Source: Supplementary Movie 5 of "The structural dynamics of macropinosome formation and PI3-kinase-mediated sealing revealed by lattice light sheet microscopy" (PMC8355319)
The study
The authors use lattice light sheet microscopy to film living mouse macrophages in 3D. They study how plasma membrane ruffles relate to macropinocytosis (uptake of extracellular fluid into large vesicles, macropinosomes) and what PI3-kinase (PI3K) activity does in it, partly by using the PI3K inhibitor LY294002.

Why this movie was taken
It is the untreated example, for comparison with an inhibitor-treated cell in another movie. It shows a small region of a fetal liver macrophage, about 12 x 13 x 10 µm, at about 7 s per volume; the printed clock (min:s) runs from 00:00 to 08:42. Four views of the same region, left to right: blue-grey isosurface of the membrane probe (outer shape only; the inside is hidden except at cut edges); merge of both probes; AktPH-mScarlet (magenta), which binds the PI3K products PIP3 and PI(3,4)P2; Mem-mNeonGreen (green), marking plasma membrane and vesicles derived from it. The last three are volumetric intensity renderings, so signals at different depths overlap. No scale bar.

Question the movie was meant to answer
In an untreated cell, how does the membrane change shape over time, and where and when does the AktPH probe collect?

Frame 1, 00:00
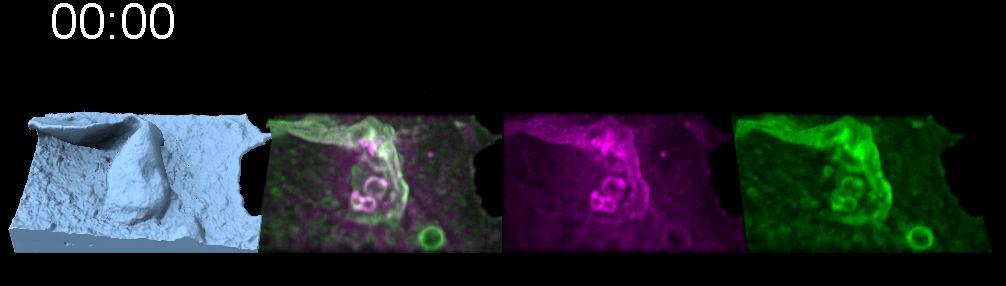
The macrophage surveys its surroundings by drinking them. Actin polymerising under the plasma membrane pushes up thin sheets, or ruffles, and where a ruffle folds over or its edges fuse, it can seal extracellular fluid into a macropinosome. PI3K converts PI(4,5)P2 in the membrane to PIP3, some of which is then dephosphorylated to PI(3,4)P2; in other work these lipids recruit proteins that remodel actin and help cups close. AktPH reports both lipids, so this untreated cell shows when PI3K products build up relative to ruffling and sealing, the baseline for the inhibitor experiment.

The cell is already mid-cycle. A tall ruffle stands on its surface, bent sharply, with one arm an upright wall and the other a broad, smooth flap that seems to lean onto the cell. AktPH marks the ruffle and is strongest near the bend, but extra or folded membrane there could raise the signal too. Beneath or within the flap, a cluster of small rings carries both probes. A companion movie of this same cell (Supplementary Movie 8) shows AktPH-rich rings filling in at the base of this ruffle about a minute earlier, so they are very probably newly formed macropinosomes still rich in PI3K products. A separate ring away from the ruffle carries Mem-mNeonGreen but almost no AktPH, so it is probably an older macropinosome that has lost these lipids.

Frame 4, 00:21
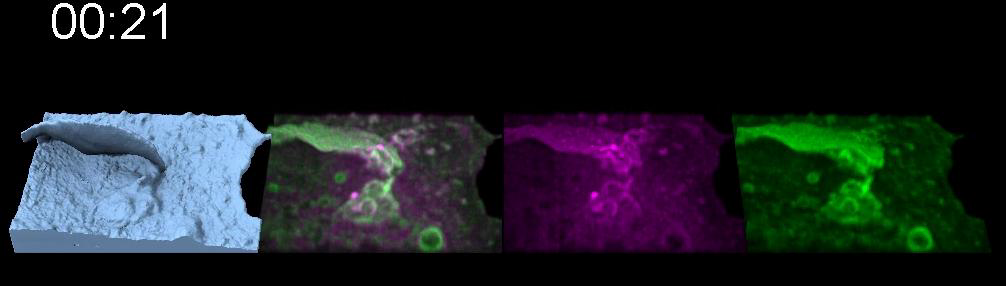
The macrophage is taking down one arm of the ruffle while the other still stands. The flap sinks within about 14 s into a low mound joined to the bend by a narrow ridge, probably as its supporting actin disassembles and its membrane folds onto or merges with the cell surface. The upright wall persists, so the collapse is locally controlled.

The rings under the flap lose PI3K products over the same interval. AktPH outlines them strongly at first, then fades to weak arcs and one bright spot, while Mem-mNeonGreen still marks a ring cluster there. The membrane remains, so PIP3 and PI(3,4)P2 are probably being removed by phosphatases as local PI3K activity falls. Bleaching fits poorly, because AktPH stays bright at the bend. This supports recently formed macropinosomes, although the rings also change shape and the moment of sealing is not visible. The older, AktPH-poor ring is unchanged.

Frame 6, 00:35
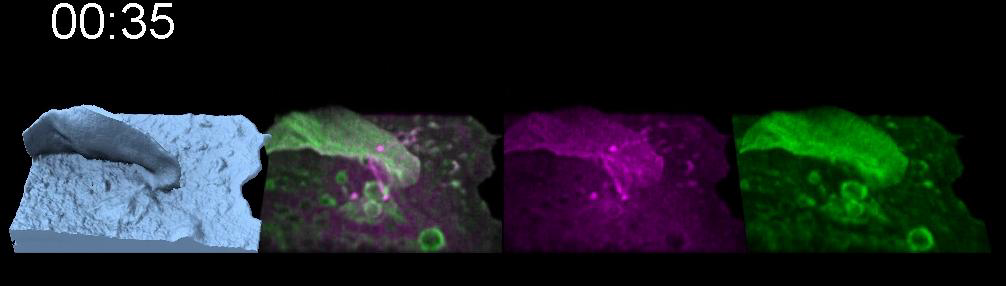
The macrophage is now rebuilding the ruffle beside the arm it took down. The standing wall first extends at the end nearest the bend, then becomes much taller and broader within about 7 s, while its end curls into a rounded lobe. Renewed actin polymerisation along its edge probably drives this, although a change in tilt could account for some of the apparent height.

PI3K products are unevenly distributed on this sheet. AktPH is modest over most of the wall, higher on the curling lobe, and concentrated at its base in bright streaks reaching toward the ring cluster. The streaks may be folds with locally high PIP3 and PI(3,4)P2, but stacked membrane could also brighten them.

Under the former flap, the mound flattens further, yet Mem-mNeonGreen resolves two rounder rings with little AktPH left. Their persistence as the surface levels strengthens the case for internal macropinosomes that have shed their PI3K products.

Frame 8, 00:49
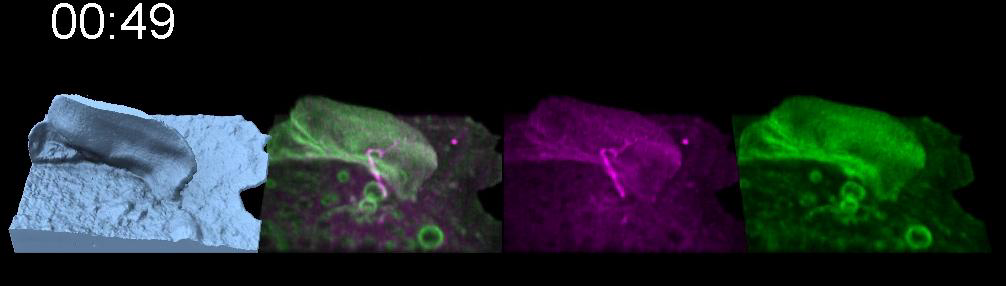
The macrophage keeps enlarging the ruffle and is shaping it into a scoop. Over 14 s the sheet rises and broadens and its face becomes hollow. The lobe at the bend spreads, while at the far end the sheet arches over a small recess. Continued actin polymerisation along the rim probably drives this, with the curvature perhaps preparing to enclose fluid, but the scoop is still open and no sealing is visible.

PI3K products do not rise across the growing sheet. AktPH instead sharpens at its base into a thin, hooked line running to the ring cluster. Mem-mNeonGreen shows no equally bright line, which weakens stacked membrane as the explanation and favours local enrichment of PIP3 and PI(3,4)P2, perhaps in a narrow fold or tubule.

The two rings persist with little AktPH of their own, apart from where the line overlaps them, and the older ring is unchanged. Growth of the sheet therefore does not require AktPH enrichment throughout it.

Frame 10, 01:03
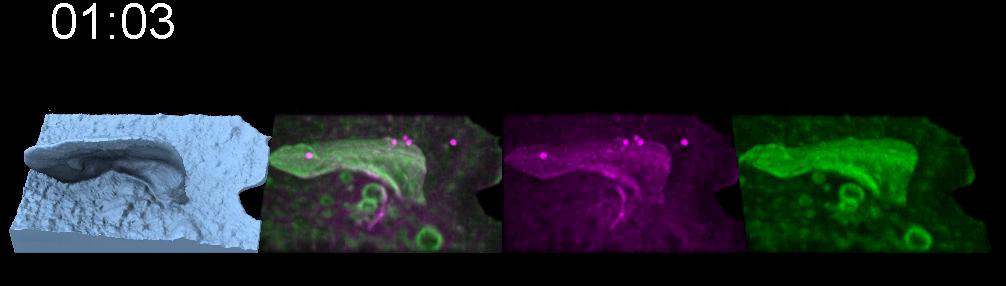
The macrophage now brings the tall ruffle down, folding it into a low, arched hood over a deep hollow. The lowering is abrupt: the sheet stays high while its far end curls further over the recess, then loses most of its visible height within about 7 s. Its actin support probably gives way or bends inward. Such folding could trap fluid, but the hollow still opens to the side, so this is not yet a sealed macropinosome.

PI3K products show no broad surge on the folding sheet. AktPH remains modest there, and the hooked line at its base loses its upper branch and becomes a dimmer arc beside the two rings. With no matching ridge on the surface, the arc probably lies in a submerged fold or tubule. The rings persist with little AktPH of their own.

Several compact AktPH spots appear along the hood without matching Mem-mNeonGreen signal; they may be probe aggregates, so they are weak evidence for PI3K activity.

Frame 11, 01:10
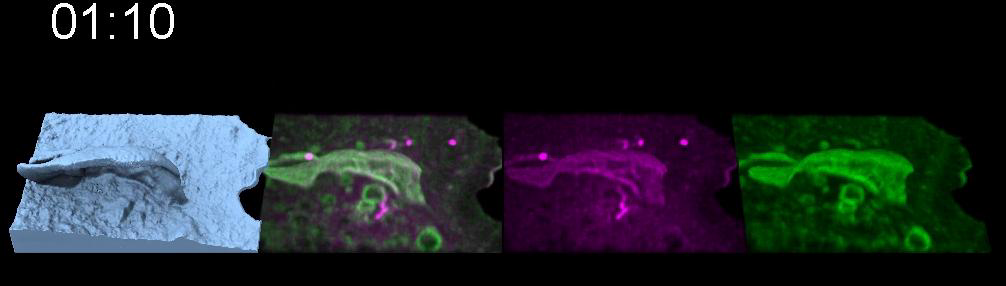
The macrophage keeps rolling the hood forward and down, so the hollow beneath it narrows to a low slit. The back of the sheet comes into view as its rim curls toward the cell surface, and the membrane pinches in between the hood and the lobe at its far end. The rim probably bends inward as its actin is remodelled, bringing it closer to a position where it could seal, but the slit still opens to the side.

AktPH stays modest across the folding sheet. Beside the two rings, the long, faint arc gives way to a short, bright, kinked streak. A submerged fold or tubule rich in PI3K products may be crumpling, since Mem-mNeonGreen again shows no matching line. A small crease appears in the surface nearby, so a link to the outside is possible but unproven.

The compact AktPH spots largely stay put as the hood drops away, so they are probably not attached to it.

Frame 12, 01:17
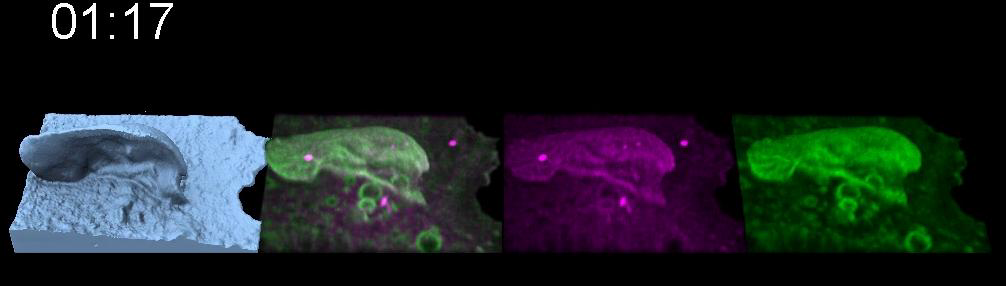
The macrophage reopens the fold instead of sealing it. Within 7 s the hood swings back up and broadens, the pinch between it and the lobe smooths out, and the two form one continuous scoop with its hollow face exposed. The inward roll was therefore not a committed closure, as my last note leaned toward. Renewed actin pushing along the rim probably lifts the sheet, though a change in tilt could account for part of it. A low ridge now runs along the scoop's base, perhaps the start of a facing lip.

AktPH covers the reopened sheet evenly and modestly, so this fast movement again comes without a surge of PI3K products. Beside the rings, the kinked streak shrinks to a compact spot, consistent with a fold or tubule collapsing or losing its PIP3 and PI(3,4)P2. Mem-mNeonGreen shows additional AktPH-poor rings near the scoop's base, but they may be older vesicles newly uncovered. Two small surface pits persist beside the cluster, so some of these compartments could still be open.

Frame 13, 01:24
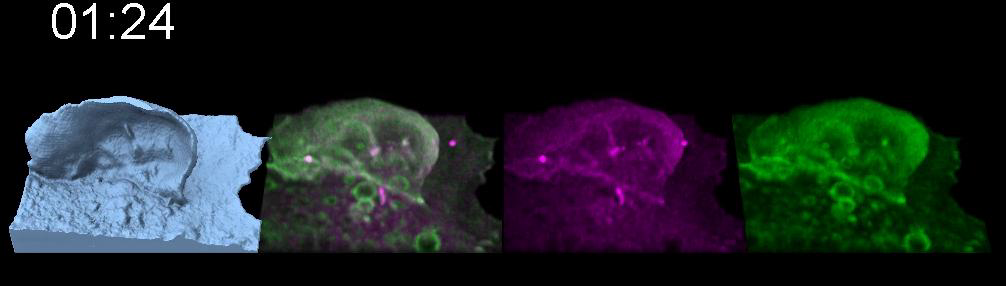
The macrophage opens the fold fully into a broad, deep cup. Within 7 s the sheet rises well above the surface and its end at the old bend straightens into a thin, upright, curved rim, probably driven by actin polymerising along the edge, though unbending of the sheet may contribute. The cup is wide open to the medium, and the low ridge along its base has not grown into a facing lip.

PI3K products now show local detail inside the cup. AktPH marks a short streak and spots on its inner face, the streak matching a small rib on the surface, and traces a thin line along the base that Mem-mNeonGreen also marks. Small folds could therefore account for part of this signal, and most of the rising sheet stays modest.

Beside the rings, the AktPH spot lengthens into a streak again, so my suggestion that this compartment was collapsing or losing its lipids looks wrong; it probably changes shape or orientation. The rings persist, AktPH-poor.

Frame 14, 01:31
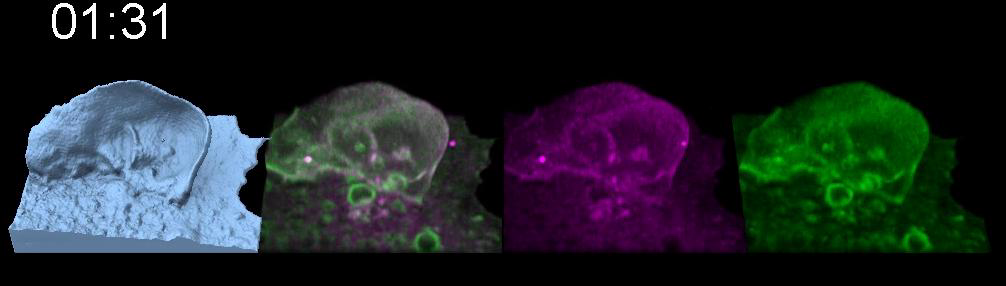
The macrophage extends the cup into a taller, more upright sheet, moving further from closure. The back of its upper rim, visible before, drops out of view as the edge straightens, so unbending probably accounts for some of the gain in height alongside actin-driven extension. The rib inside the cup lengthens toward the base. AktPH follows it as a curved line, but Mem-mNeonGreen shows it too, so folded membrane can explain much of this signal. Most of the sheet remains modest in PI3K products.

The vesicles beneath the base also reorganise. Mem-mNeonGreen now shows one larger, brighter ring where a smaller ring and a fainter one below it lay. These may have fused, as macropinosomes do in other work, though swelling or a shift in depth could look similar. AktPH loses the neighbouring bright streak, leaving diffuse patches, so loss of PI3K products or collapse of that compartment, which I discounted last time, is plausible again.

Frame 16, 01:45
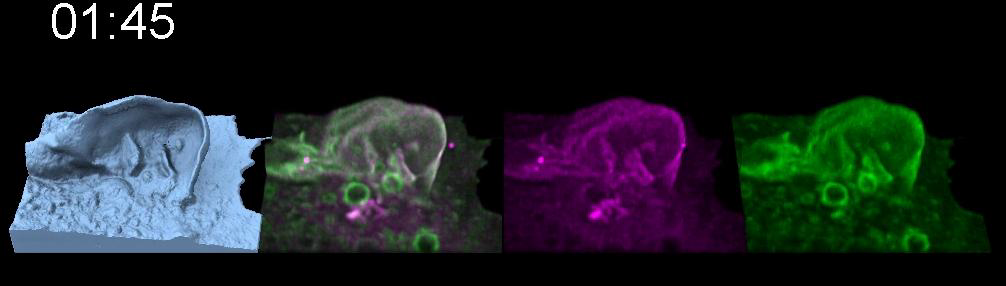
The macrophage now subdivides the cup's interior while its outer sheet comes down. The rim drops and tips forward, and the shoulder at the end away from the old bend sinks into a low fold beside a deepening cleft. Inside, the existing rib grows into a small upright ridge and a second ridge rises nearer the old bend over about 14 s. Local actin assembly probably raises these secondary ruffles, though buckling of the descending sheet could also form them. The cup is still open.

AktPH and Mem-mNeonGreen both mark the ridges, so extra membrane explains much of that signal. Beneath the larger ring, however, AktPH brightens from about 2.4 to 3.4 times the cytosolic level within 7 s and keeps rising, with little Mem-mNeonGreen change, so PI3K products probably build up there again; the loss I revived last time was temporary at most. The ring itself stays AktPH-poor, and a low curved swelling above it suggests a vesicle just under the surface. A second ring now stands out beside the new ridge, probably an existing compartment that has rounded up.

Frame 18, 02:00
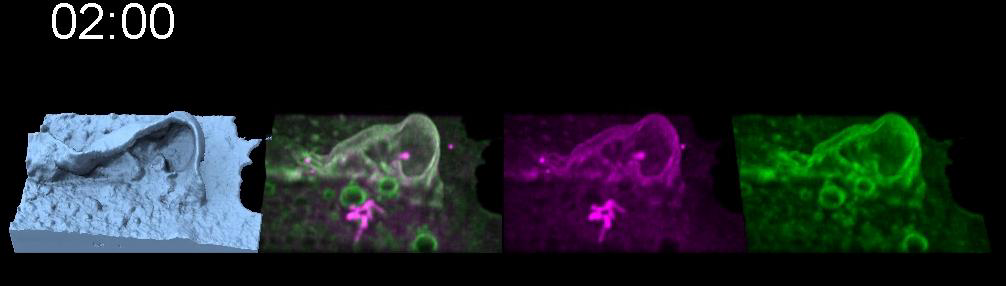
The macrophage is lowering the cup's outer sheet over the ridges inside it, unevenly. The side toward the cleft drops steadily over 15 s and tips forward into a slanting, overhanging lip, while the end at the old bend keeps a rounded, upright hood. Actin support has probably weakened or bent inward on the collapsing side. Under the hood, the second ridge and outer rim together trace an oval in both probes, perhaps a smaller cup within the first, but the surface still opens at the front, and overlapping depths could make the oval look complete.

AktPH again shows no broad rise on the descending sheet. A compact streak brightens abruptly near the top of the second ridge, with little matching Mem-mNeonGreen, suggesting local PI3K products, although a probe aggregate is possible.

Beneath the larger ring, the AktPH-rich patch grows into a bright, branched structure, reaching about five times the cytosolic level with no matching surface fold or Mem-mNeonGreen rise. This favours submerged tubules or narrow folds accumulating PI3K products over one simple compartment. The neighbouring rings remain AktPH-poor.

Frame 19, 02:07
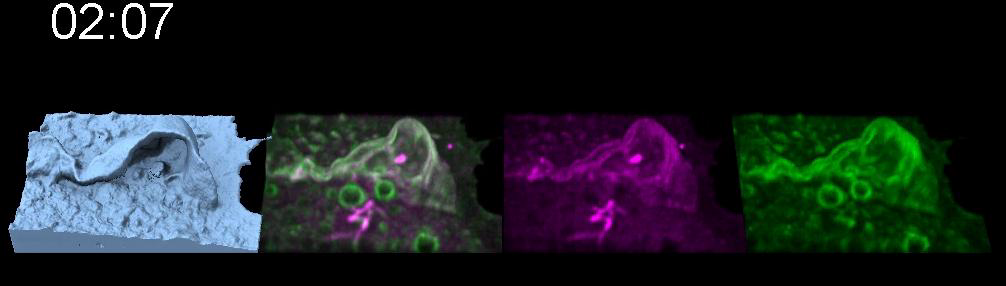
The macrophage folds the cup's outer sheet down until, on the side toward the cleft, its lip reaches or nearly reaches the cell surface. Within 7 s the first inner ridge disappears beneath it or merges with it, and only the half of the cup away from the cleft stays visibly open under the lowered hood. This could begin to enclose fluid, but contact is not fusion, and this cell has already reopened one such fold. A small new ruffle also rises beyond the cleft, so protrusion probably restarts there while the neighbouring sheet collapses.

AktPH shows no broad rise along the descending lip, and both probes mark the new ruffle. The compact AktPH streak in the cup becomes a rounder, bright spot beside the remaining inner ridge, so it is persistent, though still possibly an aggregate.

Below, the AktPH-rich branches thin but stay bright, probably as tubules or folds reshape. The two neighbouring rings look rounder and remain AktPH-poor, as expected of older macropinosomes.

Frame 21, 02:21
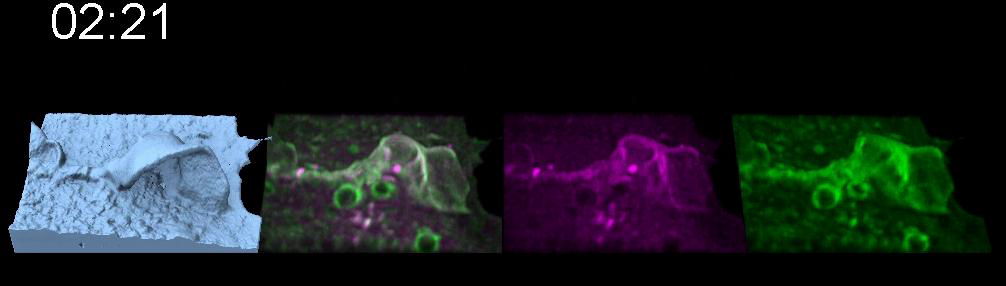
The macrophage dismantles the side of the cup that had touched down and spreads the side away from the cleft, its far side, outward. Within 7 s the lip near the cleft sinks into low remnants, probably absorbed into the surface as its actin disassembles, so that contact gives no evidence of enclosed fluid there. The far wall meanwhile fans out into a broad panel with a crisp rim, probably by actin-driven extension plus unfolding of the hood. The remaining lip then drops further, and the inner ridge disappears from view behind or beneath it. The cup stays open along the panel.

AktPH and Mem-mNeonGreen both outline the panel's rim, so folded or edge-on membrane can explain that signal. Below, the AktPH-rich branches break into dim fragments, some now matching Mem-mNeonGreen spots, probably as tubules fragment and lose PI3K products. The larger ring excludes the diffuse cytosolic AktPH from its interior, as a fluid-filled macropinosome would, while its neighbour flattens beneath a faint AktPH arc.

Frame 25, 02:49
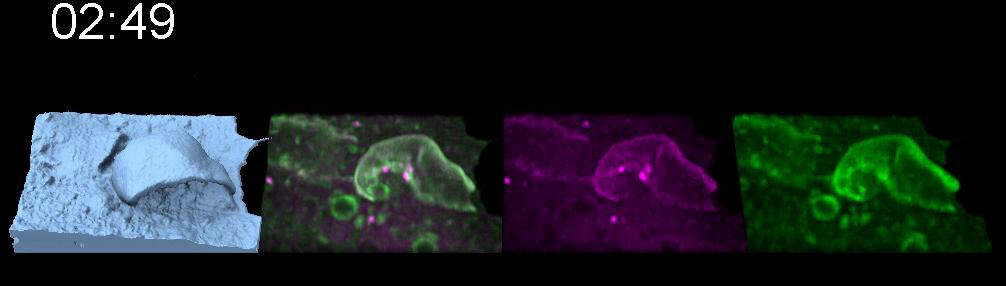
The macrophage roofs the cup over. The lip that had retracted grows forward and down again, reaching well over the base within about 14 s, then broadens into a smooth dome as the far panel's upright rim folds in and joins it. Actin-driven extension probably enlarges the near side, while bending lowers the panel. The front still gapes, so fluid is sheltered but not visibly sealed in.

Beyond the cleft, the small ruffle spreads as a low flap over the surface, until only a narrow slit separates its edge from the dome. It could merge with the dome or cell surface, but fusion is not shown.

AktPH stays modest across the dome and follows Mem-mNeonGreen at its rim, so this near-enclosure lacks a broad PI3K-product surge. Brighter spots gather near the inner fold, perhaps local PI3K products or aggregates. The AktPH-rich branches dwindle to one compact spot, supporting their fragmentation, while the larger ring persists, AktPH-poor.

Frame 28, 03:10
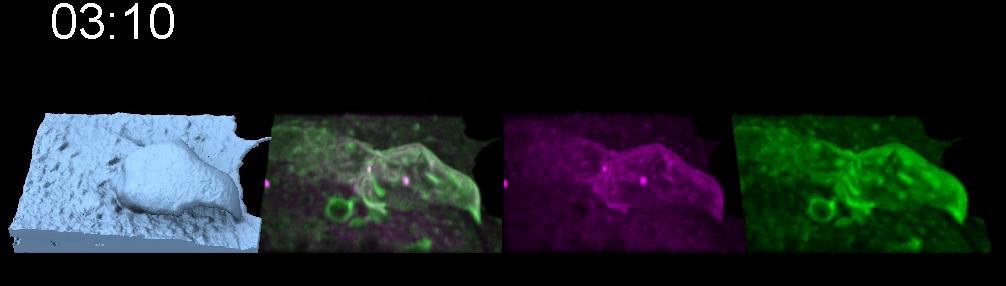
The macrophage draws the dome's front down, leaving only a low arch open at the far end. The far panel continues folding forward over the first 14 s, while the near lip keeps a notch. That notch then fills within about 7 s, bringing the near half of the lip to, or almost to, the cell surface. Actin-driven extension at the edge probably combines with bending of the sheet. The enclosed space is now much smaller at its mouth, but sealing is still not shown.

Beyond the cleft, the flap meets the dome and flattens; the slit shrinks to a faint seam and a pit. Both probes become mottled there, as expected of crumpled or closely apposed membrane.

AktPH shows no broad surge as the gap narrows. Fine curved lines at the dome's near end carry both probes, probably folds, while neighbouring Mem-mNeonGreen streaks are AktPH-poor, perhaps older compartments. The compact AktPH spot left by the branches fades away, probably as its PI3K products are lost, whereas a bright spot in the dome persists. The larger ring remains AktPH-poor.

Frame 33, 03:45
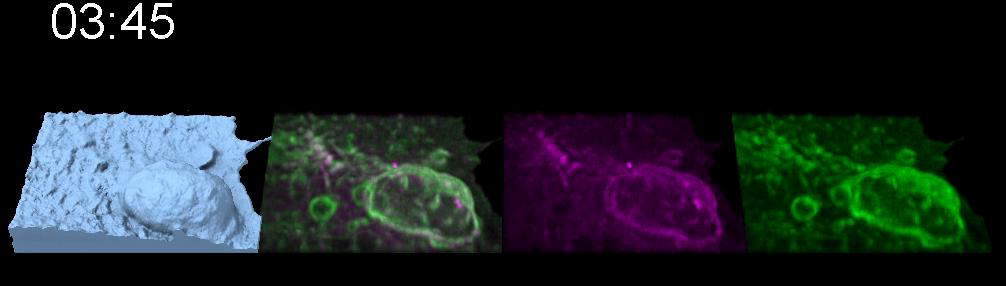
The macrophage closes the cup's mouth, or nearly does, making its best candidate so far for a large macropinosome. The lip advances along the base from the near end toward the far end, meeting the panel there after about 21 s. The open arch becomes a low, rounded bulge, and Mem-mNeonGreen traces a continuous outline around it. Actin-driven extension probably carries the lip forward like a zipper, although a narrow pore or a seam without fusion could escape detection. The roof then wrinkles before partly smoothing, perhaps as its actin support loosens.

AktPH follows the advancing lip and outlines the compartment along with Mem-mNeonGreen, so PI3K products line the closing membrane, but with no clear burst when the edges meet. Local AktPH spots develop at the far end. The central spot I called persistent disappears within 7 s.

Elsewhere, the flap beyond the cleft flattens, and AktPH streaks brighten on that side, probably marking new PI3K activity or small folds. A small ruffle rises behind the bulge, so protrusion continues. The older ring remains AktPH-poor.

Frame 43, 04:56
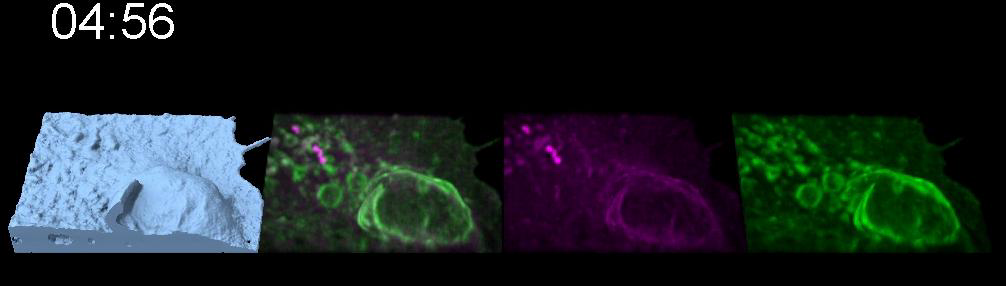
The macrophage keeps its large compartment closed while the membrane around it changes. The mouth does not reopen over 71 s. The bulge becomes a smooth mound with one crease, and Mem-mNeonGreen still outlines a strong oval around a dark interior. AktPH stays on that outline, brightest at the far end, but fades gradually there, from about 2.8 to 1.8 times the cytosolic level, while Mem-mNeonGreen holds steady. PIP3 and PI(3,4)P2 are probably being removed from membrane that the ruffle had brought in; bleaching fits poorly, because the cytosolic pool does not fade in step. Sealing is now more likely, though a narrow pore remains possible, and if it is sealed no strong PI3K response has yet followed.

Beyond the cleft, AktPH flares into many short streaks and one long line running between the older ring and the bulge, with no comparable Mem-mNeonGreen rise. This suggests PI3K products in tubules or narrow folds. The flare subsides by about 04:35, leaving compact spots. A second AktPH-poor ring stands out beside the older one.

The small ruffle behind the bulge flattens, while from about 04:21 a new one climbs at its near end, with nested arcs of membrane there and only modest AktPH.

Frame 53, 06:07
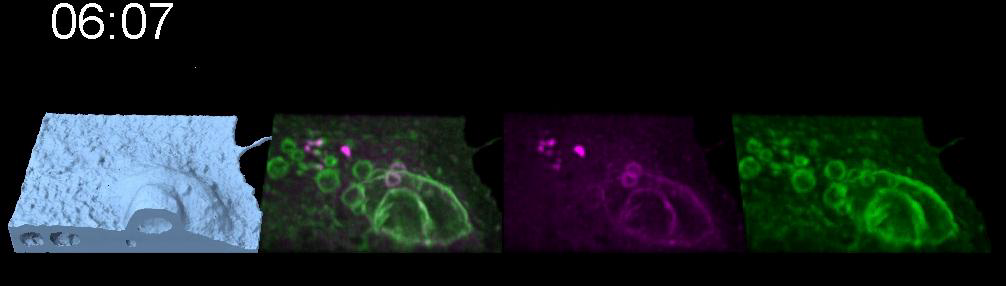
The macrophage folds a second ruffle over and brings its edge down, making a new pocket on the near side of the old mound. The ruffle arches over by 05:10, reaches further at 05:17 and meets the mound by 05:31. The cut edge then shows a continuous wall around a lumen, which later shrinks as the roof lowers. This is enclosure in that plane only; the pocket may open outside the imaged region. Actin at the edge probably drives the reach.

AktPH and Mem-mNeonGreen both line the landing edge. As the edge lands, AktPH on the wall facing the mound rises briefly, from about 2.2 to 3.4 times the cytosolic level at 05:31-05:38, and eases by 05:53, while Mem-mNeonGreen changes far less, so a modest, local build-up of PI3K products probably accompanies contact. At the mound's margin, an AktPH spot appears by 05:10, and two small AktPH-rich rings stand out by 05:45, then dim. They are probably young macropinosomes losing PIP3 and PI(3,4)P2.

Beyond the cleft, AktPH-poor rings become larger and rounder, and cavities widen at the cut edge, suggesting macropinosomes swelling, fusing or shifting into view. The cut edge shows no cavity under the old mound, but one plane need not cross that compartment, and Mem-mNeonGreen still outlines it, so this does not argue against its sealing.

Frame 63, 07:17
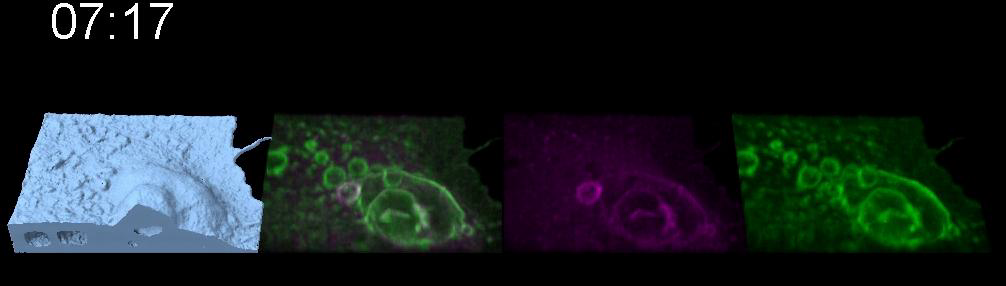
The macrophage now gives the clearest localised PI3K response seen so far with either large fold. An AktPH streak appears by 06:28 along the pocket's inner wall, on the old-mound side, peaks around 06:49-06:56 at about twice its starting brightness, then fades to a spot, while Mem-mNeonGreen stays level. PI3K products probably build up locally and are then removed, perhaps as the pocket seals. The same wall showed a smaller, briefer rise when the edge landed at about 05:31, so this larger one comes more than a minute after contact and the two steps may be separate. Mem-mNeonGreen then traces a rounder oval with a short internal bar, while at the cut edge the roof sinks into a peak over a smaller lumen, so part of the pocket may be collapsing.

Toward the cleft, an AktPH-rich ring emerges by 06:56 and brightens, with weak Mem-mNeonGreen. It lies where an AktPH-poor ring sat, so it is either a young macropinosome or an older one regaining PI3K products. A nearby ring at the mound's margin now lacks AktPH but remains, supporting lipid loss. The bright spots beyond the cleft have faded.

